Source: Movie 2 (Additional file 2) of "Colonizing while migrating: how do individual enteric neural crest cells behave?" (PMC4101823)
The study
The authors film enteric neural crest-derived cells (ENCCs), the precursors of the gut's nervous system, in explants of embryonic mouse gut. They measure the speed and direction of individual cells at different distances from the migratory wavefront, and test the role of cell contact, neurites and EDNRB signalling.

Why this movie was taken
It follows a single cell in an untreated E12.5 colon explant from an Ednrb-hKikGR mouse, the same explant as Movie 1. All ENCCs express KikGR, which is green until violet light converts it to red; newly made protein is green, so converted cells can turn orange. A group 600 to 700 µm from the wavefront was converted before filming. The white line is the track of one converted cell. Frames are projected confocal z-series, 10x objective, every 4 min (stated for Movie 1); the cell was followed for 16 h. Caudal (towards the anal end) is right. Single panel, no printed clock or scale bar.

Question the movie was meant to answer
What path does an individual ENCC take through the network over many hours, and how does it move relative to the gut axis and to other ENCCs?

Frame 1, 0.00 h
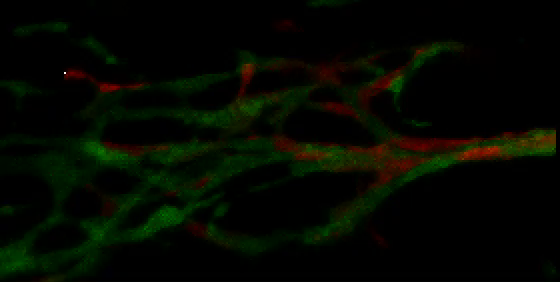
Enteric neural crest-derived cells (ENCCs) are colonizing this E12.5 colon as a network of interconnected chains threading through unlabelled gut mesenchyme. In other work, GDNF and EDN3 each promote their migration, EDN3-EDNRB signalling also delays differentiation and raises their contractility and traction, and ENCCs must proliferate to invade the colon (PMC12876838). Cells and neurites of neighbours probably serve as substrate for those that follow. The population advances caudally, but that net advance does not reveal what each member does. Because every ENCC expresses KikGR, individuals are hard to separate in a chain; photoconverting a subset makes single paths readable.

At the start, the strands branch and rejoin around cell-poor spaces, then converge caudally on a thick strand that leaves the field. Converted ENCCs already lie interspersed among unconverted ones across several strands. This is mixing: in Movie 1 of the same explant they begin as one compact converted group, about 3.7 h before this image at its stated 4 min per image. On that interval this clip spans about 11.6 h, so the labelled hours run about 1.4 times long. Many converted cells are elongated along their strand, but one spans crosswise between two, so the network offers routes across the gut axis too. The track begins as a point at the rostral tip of a slender converted profile near the network's edge. In Movie 1 this cell had just stretched caudally onto the strand, but where its body will go is not yet known.

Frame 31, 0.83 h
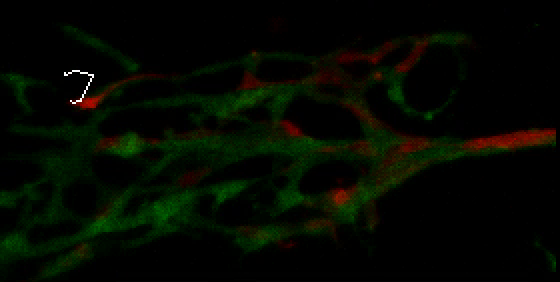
The tracked ENCC changes direction by replacing one protrusion with another. It withdraws its rostral tip and gathers into a compact body, then extends a new process crosswise toward the network's interior by about 0.4 h. The body follows, ending slightly rostral of where it began, while a long thin process stays extended caudally along the strand. The track follows the cell's tip, so its early caudal leg is mainly retraction, and its sharp turn is a switch of process, not a sprint. Probably actin-driven protrusion wins at the new site while actomyosin contraction pulls in the old one.

Neighbours also change places: in a central strand, an unconverted ENCC slides caudally past a converted one, showing mixing directly. The earlier crosswise cell settles into the inner strand. The scaffold itself changes as ENCCs bridge the large cell-poor space and a process nearly closes the caudal loop, creating new routes.

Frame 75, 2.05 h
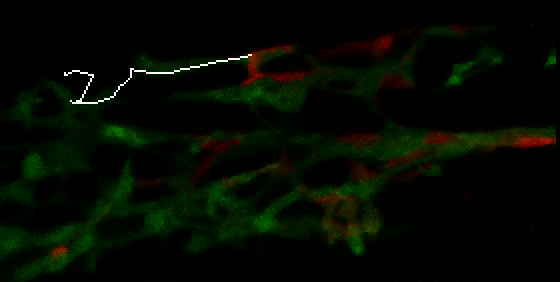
The tracked ENCC now advances caudally by moving its body along the process it already had in place, which therefore serves as its leading process. The body travels up it to a junction with an unconverted ENCC by 1.25 h and stalls there until about 1.44 h. It then releases and runs quickly along the network's edge, fastest between 1.63 and 1.85 h. A faint unconverted strand lies along the route, consistent with neighbours' processes serving as its track. Contact at the junction probably held the cell until its rear detached. By 2.05 h it reaches a fork, with converted processes along both the outer and inner strands, though a converted neighbour may contribute to the inner one.

In the central strand, a converted ENCC passes a nearly stationary unconverted one, so progress is individual even within a chain. Meanwhile the process nearly closing the caudal loop retracts into a compact cell, which later re-extends: these routes are temporary.

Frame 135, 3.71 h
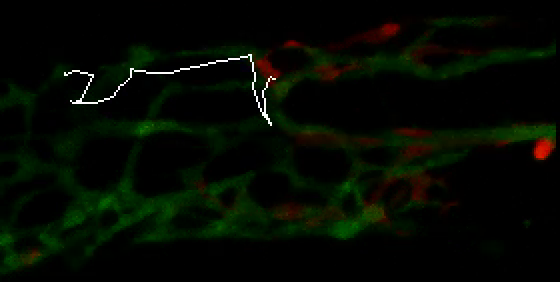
The tracked ENCC stops advancing caudally and crosses the gut axis, then turns back. By 2.33 h it has largely given up the outer branch of the fork and gathered its body on the inner strand. It then sends a process along a bridge of unconverted cells and moves its body down to the central strand by 2.88 h. Instead of joining that strand, it reverses and is back near the fork by 3.43 h, so more than an hour of motility yields almost no caudal gain. By about 3.60 h it reopens the outer branch, sending a thin process caudally round it while the body stays at the fork. The converted cell left on the central strand is probably a neighbour, since a dim converted cell already lay there before the tracked one arrived. Contact there may have stalled its leading process, letting its other end take over.

At the caudal end, a bright converted ENCC leaves the thick strand, retracts its protrusion and rounds up. This could be lost traction, preparation for division or injury; no division is visible. Meanwhile, unconverted cells close the caudal loop into a continuous strand.

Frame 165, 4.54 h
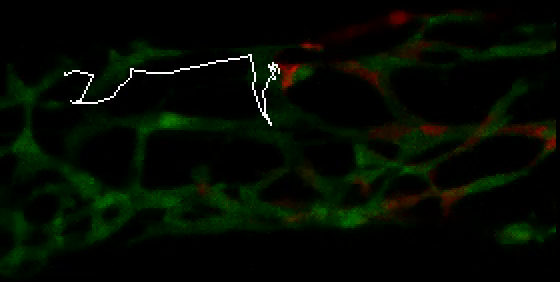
The tracked ENCC pauses near the fork, its body making small back-and-forth movements with almost no net travel while it reaches in more than one direction. A thin converted process extends caudally along the outer branch to about 4.35 h, then its bright tip rounds into a bead and begins to slide back; this is probably the cell's own process, although the connecting neck becomes too thin to follow. Meanwhile the body's inner side wraps around an unconverted ENCC between about 3.88 and 4.15 h before settling beside it. Probably neither front gains enough traction to carry the body; adhesion to the neighbour could also hold it.

Other ENCCs keep moving and rebuilding the scaffold. At the caudal end, the rounded converted cell elongates again by 3.99 h and forks its tip by 4.12 h, so serious injury now looks unlikely, and no division was seen. A mixed group from the opposite strand grows toward it; the two sides meet between 4.24 and 4.35 h, closing a new loop. An unconverted cell body then advances along this bridge, showing how a fresh link becomes a route. Between the inner and central strands, a thin crosswise process visible by 4.12 h thickens as a converted ENCC bends onto it. A separate unconverted ENCC brightens beyond the network, probably entering the imaged depth.

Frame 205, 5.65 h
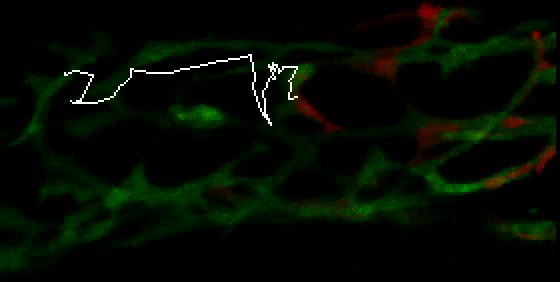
The tracked ENCC ends its pause by crossing the gut axis again, and this time it turns caudally toward the central strand. First the bead at the end of its outer process slides back into the body by about 4.71 h, so one competing front is gone before the body moves. The cell stretches along its unconverted neighbour, overlapping it by 4.90 h, then redirects. Its body travels down a dim unconverted bridge between 5.09 and 5.45 h, leaving the neighbour near the fork, so adhesion there was reversible. On arrival it extends processes both rostrally and caudally. By 5.65 h only the caudal one remains, probably because that front gained firmer traction and the competing one was pulled in. The track now ends at the cell's rear, so it understates how far the front has reached.

The scaffold keeps turning over: rostrally, an unconverted crosswise link thins to a thread at its central-strand end by about 4.90 h, parts by about 5.3 h and shrinks into the opposite strand. Caudally, a mixed strand that ended freely reaches the outer strand as a converted ENCC advances along it.

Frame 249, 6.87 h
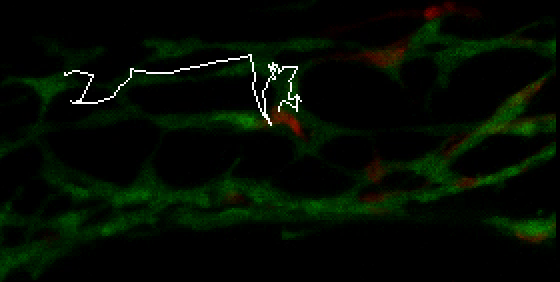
The tracked ENCC abandons its caudal course, so the firmer traction I inferred at its caudal front was only temporary. It first stretches both ways, up the unconverted bridge and caudally along the central strand. By 6.26 h it has pulled into a compact body on the bridge, with only a thread still reaching caudally. It re-extends up the bridge at 6.45 h, then shifts rostrally and sends a forked process toward a crosswise junction at 6.67 h. By 6.87 h the body is back on the central strand, front toward that junction. Probably several fronts compete for adhesion, with contraction withdrawing the losers. Meanwhile an unconverted ENCC advances caudally along the same strand and meets its rear, so a shared route does not impose a shared direction.

In the caudal loop, two rounded unconverted bodies appear by 6.26 h, separate by 6.45 h and flatten into the strand by 6.67 h. This is probably a division, with daughters rejoining the network.

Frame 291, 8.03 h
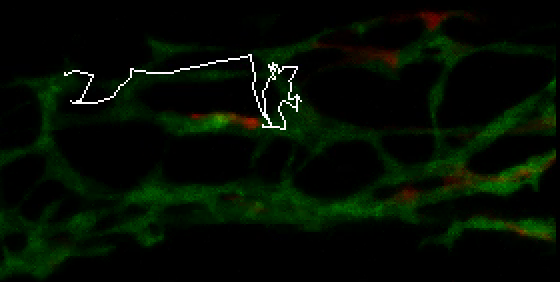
The tracked ENCC commits to a rostral course, against the population's net advance. It first stretches a long, thin process caudally to about 7.25 h while its body stays on the central strand. A rostral process then appears, the caudal one withdraws by 7.45 h, and the body moves up to the unconverted ENCC behind it. It stalls there, compact, through 7.83 h, while that neighbour, which had been advancing caudally, shifts slightly rostrally. By 8.03 h its converted signal overlaps and extends beyond the neighbour, so it is probably squeezing past. Contact therefore slows it without fixing its direction, and the track again lags behind its front.

Around the caudal loop, one converted ENCC runs caudally along one limb while another travels rostrally along the other, so reversal is not peculiar to the tracked cell. Meanwhile, an unconverted process grows from the outer strand, reaches the loop by about 7.64 h and persists as a crosswise bridge, probably offering another route.

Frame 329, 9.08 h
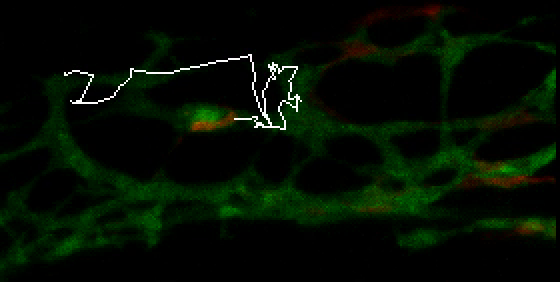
The tracked ENCC gets around the neighbour in its path by changing sides. Its first attempt, which I read as squeezing past, fails: the converted process along the neighbour's outer side withdraws, leaving the cell compact and caudal to it at about 8.55 h. A new process then grows along the neighbour's inner side, and by 8.91 h the body has followed, while the neighbour becomes rounder. Probably the first front lost traction and the second found a freer surface. They lie side by side at 9.08 h, so passing is incomplete. A thin converted thread now reaches across the cell-poor space toward the opposite strand, perhaps probing another route.

On the outer loop, another converted ENCC first sends a process rostrally, then moves its body after it, again against the net advance. Caudally, a converted ENCC instead extends a free process caudally from its strand after 8.55 h. Below it, an unconverted ENCC gathers into a compact body and its link to its strand thins to a thread, so connections keep turning over.

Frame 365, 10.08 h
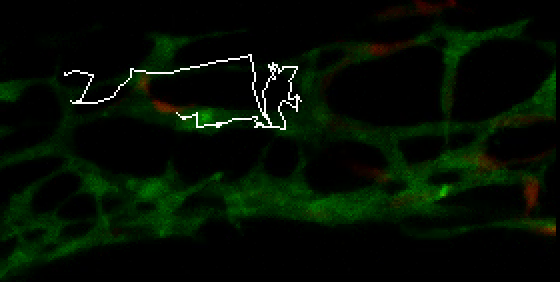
The tracked ENCC completes its passage around the neighbour and continues rostrally, almost undoing the caudal run it made along the outer strand after 1.44 h. It stays largely alongside the neighbour to about 9.58 h, with thin converted processes on both sides of it. A long process then extends rostrally by 9.74 h, and the body follows along a dim unconverted strand. By 10.08 h its front reaches the outer strand, while the bright neighbour remains behind. Probably the new front found traction on that strand and contraction pulled the rear free. The thread across the cell-poor space has withdrawn, consistent with failed probing.

Caudally, the converted ENCC with the free process swings it crosswise by 9.25 h. Its body follows, separating from a converted neighbour by 9.74 h and ending up spanning the gap, while that neighbour moves into the strand above. Below, the compact unconverted ENCC stretches into a thin strand, so its gathering was temporary.

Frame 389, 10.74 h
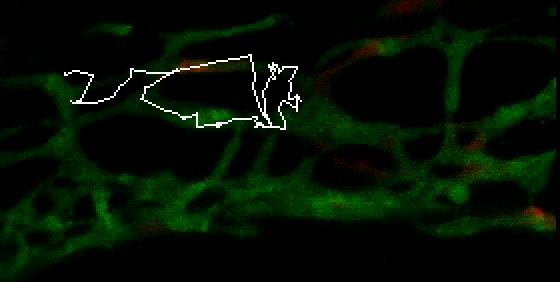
The tracked ENCC turns its rostral run back into caudal travel by rounding the end of the cell-poor space and entering the outer strand. It pulls its rear off the central strand and bends round the rostral corner by 10.41 h. From 10.52 h it stretches caudally, and the body follows quickly between 10.63 and 10.74 h, as the track closes a loop onto the route it took after 1.44 h. Traction on the shared strand probably carried it round, so reversal here follows the scaffold's layout and need not mean a response to a new directional cue.

Elsewhere, two crosswise links form between the lower and central strands: a thread already spanning the gap thickens from about 10.4 h, and rostral to it a new unconverted process grows out and reaches the central strand by 10.74 h. Caudally, the converted ENCC spanning the gap plants its far end on the lower strand, then draws its body down and becomes compact there by about 10.55 h. Nearby, a converted ENCC seems to slip past an unconverted one onto the strand above. That unconverted cell rounds up, perhaps after losing adhesion or before dividing.

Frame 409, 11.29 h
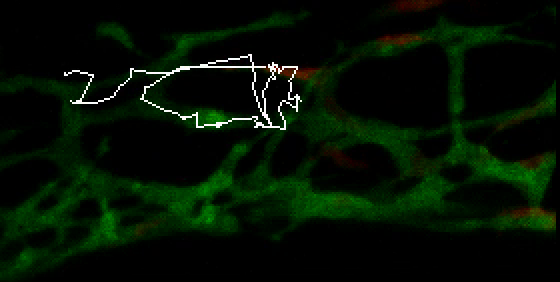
The tracked ENCC makes its most sustained caudal run since its early one, passing the spot where it paused at about 4 h. Its slender body keeps moving along the outer strand, fastest after about 11.10 h, and by 11.29 h its front reaches the caudal loop's junction. It is now close to the caudal limit it reached on the bridge and central strand near 6 h, but has not yet passed it. Sustained polarity and good traction probably carry it through; the place itself evidently does not impose a stop.

On the outer loop, a converted ENCC draws in its rostral side and shifts caudally. Part of the long converted signal rostral to it does not follow: from about 10.95 h it separates, stays on the loop's rostral limb and moves inward, so it is probably a second, dim converted ENCC that had overlapped the first. Farther caudal, two converted neighbours diverge: one leaves its junction, stretching thinly along the upper strand, while the other slides caudally past unconverted cells. On the lower strand, another converted ENCC extends rostrally. Proximity therefore does not dictate a common route.

The rounded unconverted ENCC elongates and merges into its strand by about 11.02 h, making lasting adhesion loss unlikely; division remains possible, but separate daughters are not clear. A thin process across the foot of the long crosswise bridge thickens into a firmer link.

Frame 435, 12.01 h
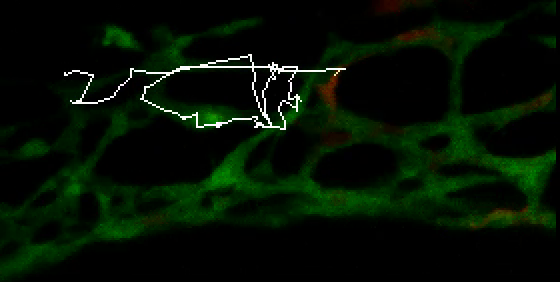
The tracked ENCC ends its caudal run by forking at the loop's junction and then turning across the gut axis. It shortens there by 11.40 h and sends one process onto the outer limb and another onto the loop's rostral limb by 11.49 h. The inward one wins the body, most of which lies on the rostral limb by 11.65 h. The outer one is not lost: a thin converted thread still runs along the outer limb at 12.01 h, continuous with the cell's outer end. The body then slows, curved along the limb. Probably the inward front gained better traction, since the outer route was equally open and another converted ENCC creeps caudally along it. The track mostly marks the cell's outer end, so it understates this turn.

Just inward, a dim converted ENCC redirects its process toward the lower strand, stretches along an unconverted link by 11.65 h, then withdraws and flattens along the central strand by 12.01 h, which looks like failed probing. Nearby, a blunt unconverted process joins the central strand by 11.54 h and thickens into a sturdy bridge. Caudally, a converted ENCC on the lower strand contracts, shifts rostrally and re-extends, again against the net advance.

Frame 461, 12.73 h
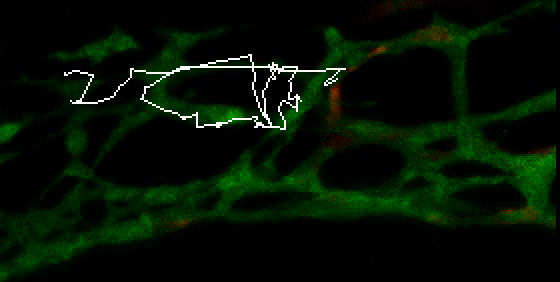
The tracked ENCC settles on the loop's rostral limb while holding processes in opposite directions. It becomes compact by 12.12 h, sends a thin process toward the central strand at 12.37 h, largely withdraws it by 12.48 h, then stretches that way again by 12.73 h, its body shifting slightly inward. The track's small hairpin thus records hesitation, probably because the inward process gained little traction at first. Its outer thread meanwhile brightens along the outer limb: at 12.2 to 12.4 h it runs without a break from the body to a thickened tip, so this is most likely the cell's own second process, though a closely apposed neighbour cannot be excluded. By 12.73 h that tip has become beaded and its neck faint, while the body holds its place between the two fronts.

The dim converted ENCC nearby probes the link toward the lower strand again by 12.62 h, so its earlier withdrawal did not settle its direction. Beside the long bridge, a slender unconverted link breaks, then reaches the bridge again by 12.73 h. At the loop's junction, an unconverted ENCC pushes a free process outward, which thickens into a blunt projection. Rostrally, paired rounded unconverted bodies at 12.12 h suggest a division.

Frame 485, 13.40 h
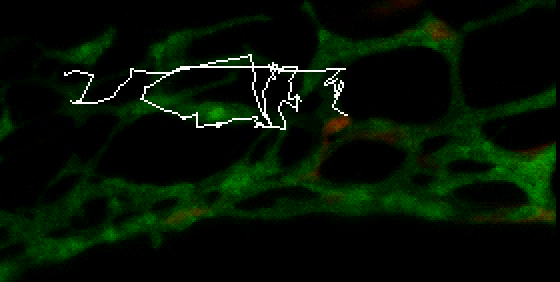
The tracked ENCC leaves the loop's rostral limb and completes its inward crossing to the central strand. Up to 13.18 h it barely travels: it stays stretched along the limb while the converted signal on the outer limb draws back around the corner into it. That signal was therefore probably its own second process, although a closely apposed neighbour cannot be excluded. The rear then comes free, and between 13.18 and 13.29 h the body moves quickly onto the central strand, shortening as it arrives. Probably inward traction held while actomyosin contraction released the outer attachment. By 13.40 h the cell lies along the strand, tilted caudally, with the track at its outer caudal end.

The limb is nearly empty once it leaves, so the cell had itself been much of that link: ENCCs are scaffold as well as travellers. A thin converted process now reaches the lower strand, but it could belong to the tracked cell or to its dim neighbour, so the next direction is open. On the outer loop, another converted ENCC stretches rostrally, then becomes compact again with little net movement.

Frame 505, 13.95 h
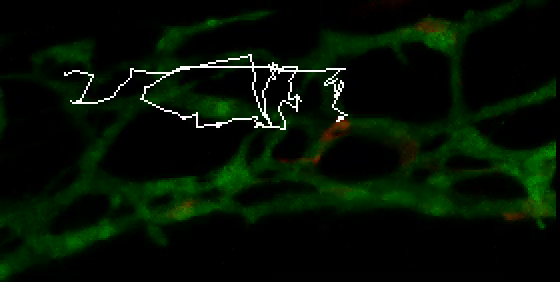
The tracked ENCC holds its body on the central strand while redirecting the converted process beneath it. That process first reaches the lower strand and thickens near its far end by about 13.67 h. Its tip then draws back from that strand, the swelling becomes a bend, and a thin rostral extension grows from it, crossing a cell-poor space by 13.95 h. The dim converted neighbour meanwhile moves caudally round the small loop, so the process is more likely the tracked cell's own, though another apposed cell is possible. The nearly static track misses this probing. Probably outer adhesion anchors the body while actin-driven protrusion tests a new direction.

Rostrally, a faint crosswise link across the cell-poor space thickens from its inner end after about 13.59 h, probably as an unconverted cell moves onto it: a thread becoming a cellular bridge. Caudally, a long converted ENCC on the lower strand shortens, briefly pushes a process off the strand at 13.87 h and withdraws it, which looks like probing without lasting traction.

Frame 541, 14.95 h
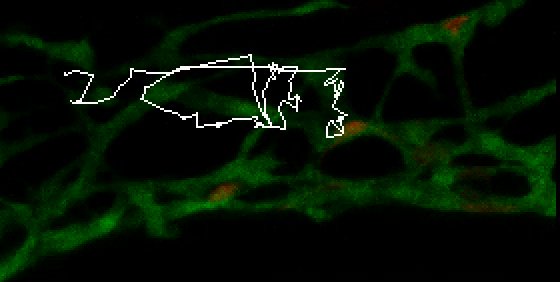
The tracked ENCC abandons its rostral probe and turns caudally along the central strand. The thin rostral extension withdraws by about 14.28 h, while the body broadens and shifts slightly rostrally and inward. A new process then extends caudally along the outer rim of the small loop from about 14.4 h and is long and thin by 14.62 h, while a bright process still holds the inner limb. Between about 14.75 and 14.87 h that process thins abruptly to a faint thread as the body gathers toward the new front, which suggests that both belonged to one cell. Probably the caudal front gained traction and contraction freed most of the rear. The track's tiny loop mostly reflects this reorientation and lags behind the cell.

Unconverted processes fork from the outer strand into the large cell-poor space; by 14.95 h one reaches the central strand while the other has shortened. Rostrally, one of two parallel links detaches and retracts after about 14.45 h. On the lower strand, a converted ENCC sends a thin process caudally by 14.62 h, then draws its body after it and becomes compact.

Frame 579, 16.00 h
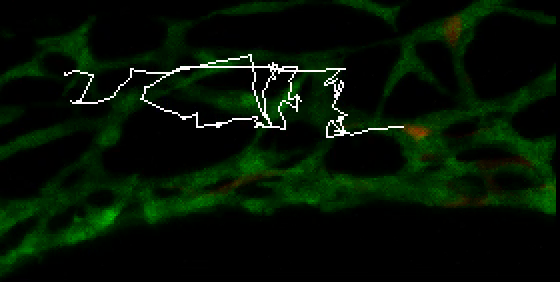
The tracked ENCC turns its new caudal polarity into a directed run along the central strand. It stays at the loop's rostral end to 15.11 h, is stretched thin over the outer rim by 15.31 h, then frees its rear and shortens onto the strand beyond, compact by 16.00 h at its most caudal position yet. Contraction toward a well-anchored front probably drew the body forward. On the inner limb, the thread of its old process lets go at the lower strand after about 15.25 h: its end draws up the limb and condenses to a dot by 15.64 h, gone by 15.83 h, probably a late-retracting rear process. Over the whole recording the cell does advance caudally, but mostly in short runs between crossings, pauses and reversals: its net gain is only about a quarter of the track's length.

On the lower strand, the compact converted ENCC re-elongates from 15.31 h, extending caudally with little body travel. Rostrally in the outer network, an unconverted process grows caudally and inward, still free-ended, so the scaffold is still remodelling.

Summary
ENCCs colonize this colon as a network they both build and travel through. In other work, GDNF-RET and EDN3-EDNRB signalling support this colonization; neither is tested here. The tracked ENCC ran caudally along the outer strand (1.44 to 2.05 h), crossed the gut axis and returned (by 3.43 h), and paused beside a neighbour (to about 5 h). It crossed inward again (by 5.45 h), wavered, then travelled rostrally past another ENCC (about 7.5 to 10.08 h). Rounding a cell-poor space, it ran caudally to the loop's junction (10.5 to 11.4 h), forked there, crossed to the central strand by about 13.3 h and, after probing rostrally, made a last caudal run to the end. Turns usually came when one process replaced another, probably through actin-driven protrusion, adhesion and actomyosin contraction of the losing end; in other work EDN3 stabilizes ENCC lamellipodia (PMC5131347) and raises traction (PMC12876838). Meanwhile, ENCCs exchanged neighbours and strands formed, broke and thickened, so available routes kept changing. Times are those of the labels. Matching images with Movie 1, at its stated 4 min interval, puts the clip at about 11.6 h, so labelled durations are about 1.4 times too long.

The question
The movie answers clearly for this cell and partly for ENCCs generally. The cell takes a looping path with net caudal gain of roughly 200 µm along a track of roughly 800 µm (scale inferred from the group's stated distance to the wavefront), made mostly in short runs separated by crossings, pauses and reversals. By 4.54 h its track shows the early run, the crossing and return, and the pause; by 10.08 h, the long rostral excursion; by 12.73 h, the closed loop; by the end, the final caudal gain. It follows strands and passes neighbours rather than keeping a fixed place in a chain. Its path is not everyone's: in Movie 1 of the same explant, a tracked converted ENCC goes about three times as far caudally in about 10 h. A commentary on the study likewise reports unpredictable individual directions with a caudal bias for cells behind the front (PMC4096386). Projection, a lagging track and crowded contacts limit exact identities, and no cause is tested.

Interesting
1. The tracked ENCC passes a neighbour only after switching sides (8.03 to 10.08 h). Contact may delay a cell without setting its direction. I am fairly sure of the passage, unsure of the mechanism. Membrane-labelled 3D imaging with N-cadherin or integrin perturbation would test it.

2. The loop's limb nearly empties when the cell leaves (13.18 to 13.40 h), so a link can be largely one cell. Routes may then depend on who stays. I am fairly confident, though dim processes could remain. Ablating single bridging cells, with a neurite marker to show what persists, would test whether followers reroute.

3. Opposing processes often precede turns (3.6 to 5.0 h, 5.65 to 8.03 h, 11.4 to 13.3 h and 14.4 to 15.8 h), and three times the losing one lingers as a thread whose tip beads up and slides back. Direction may reflect competition between fronts rather than a new guidance cue. I am fairly sure of the pattern, less of its cause, and thin necks leave some ownership uncertain. F-actin and myosin reporters with local photoactivation of Rac would test whether strengthening one front decides direction.

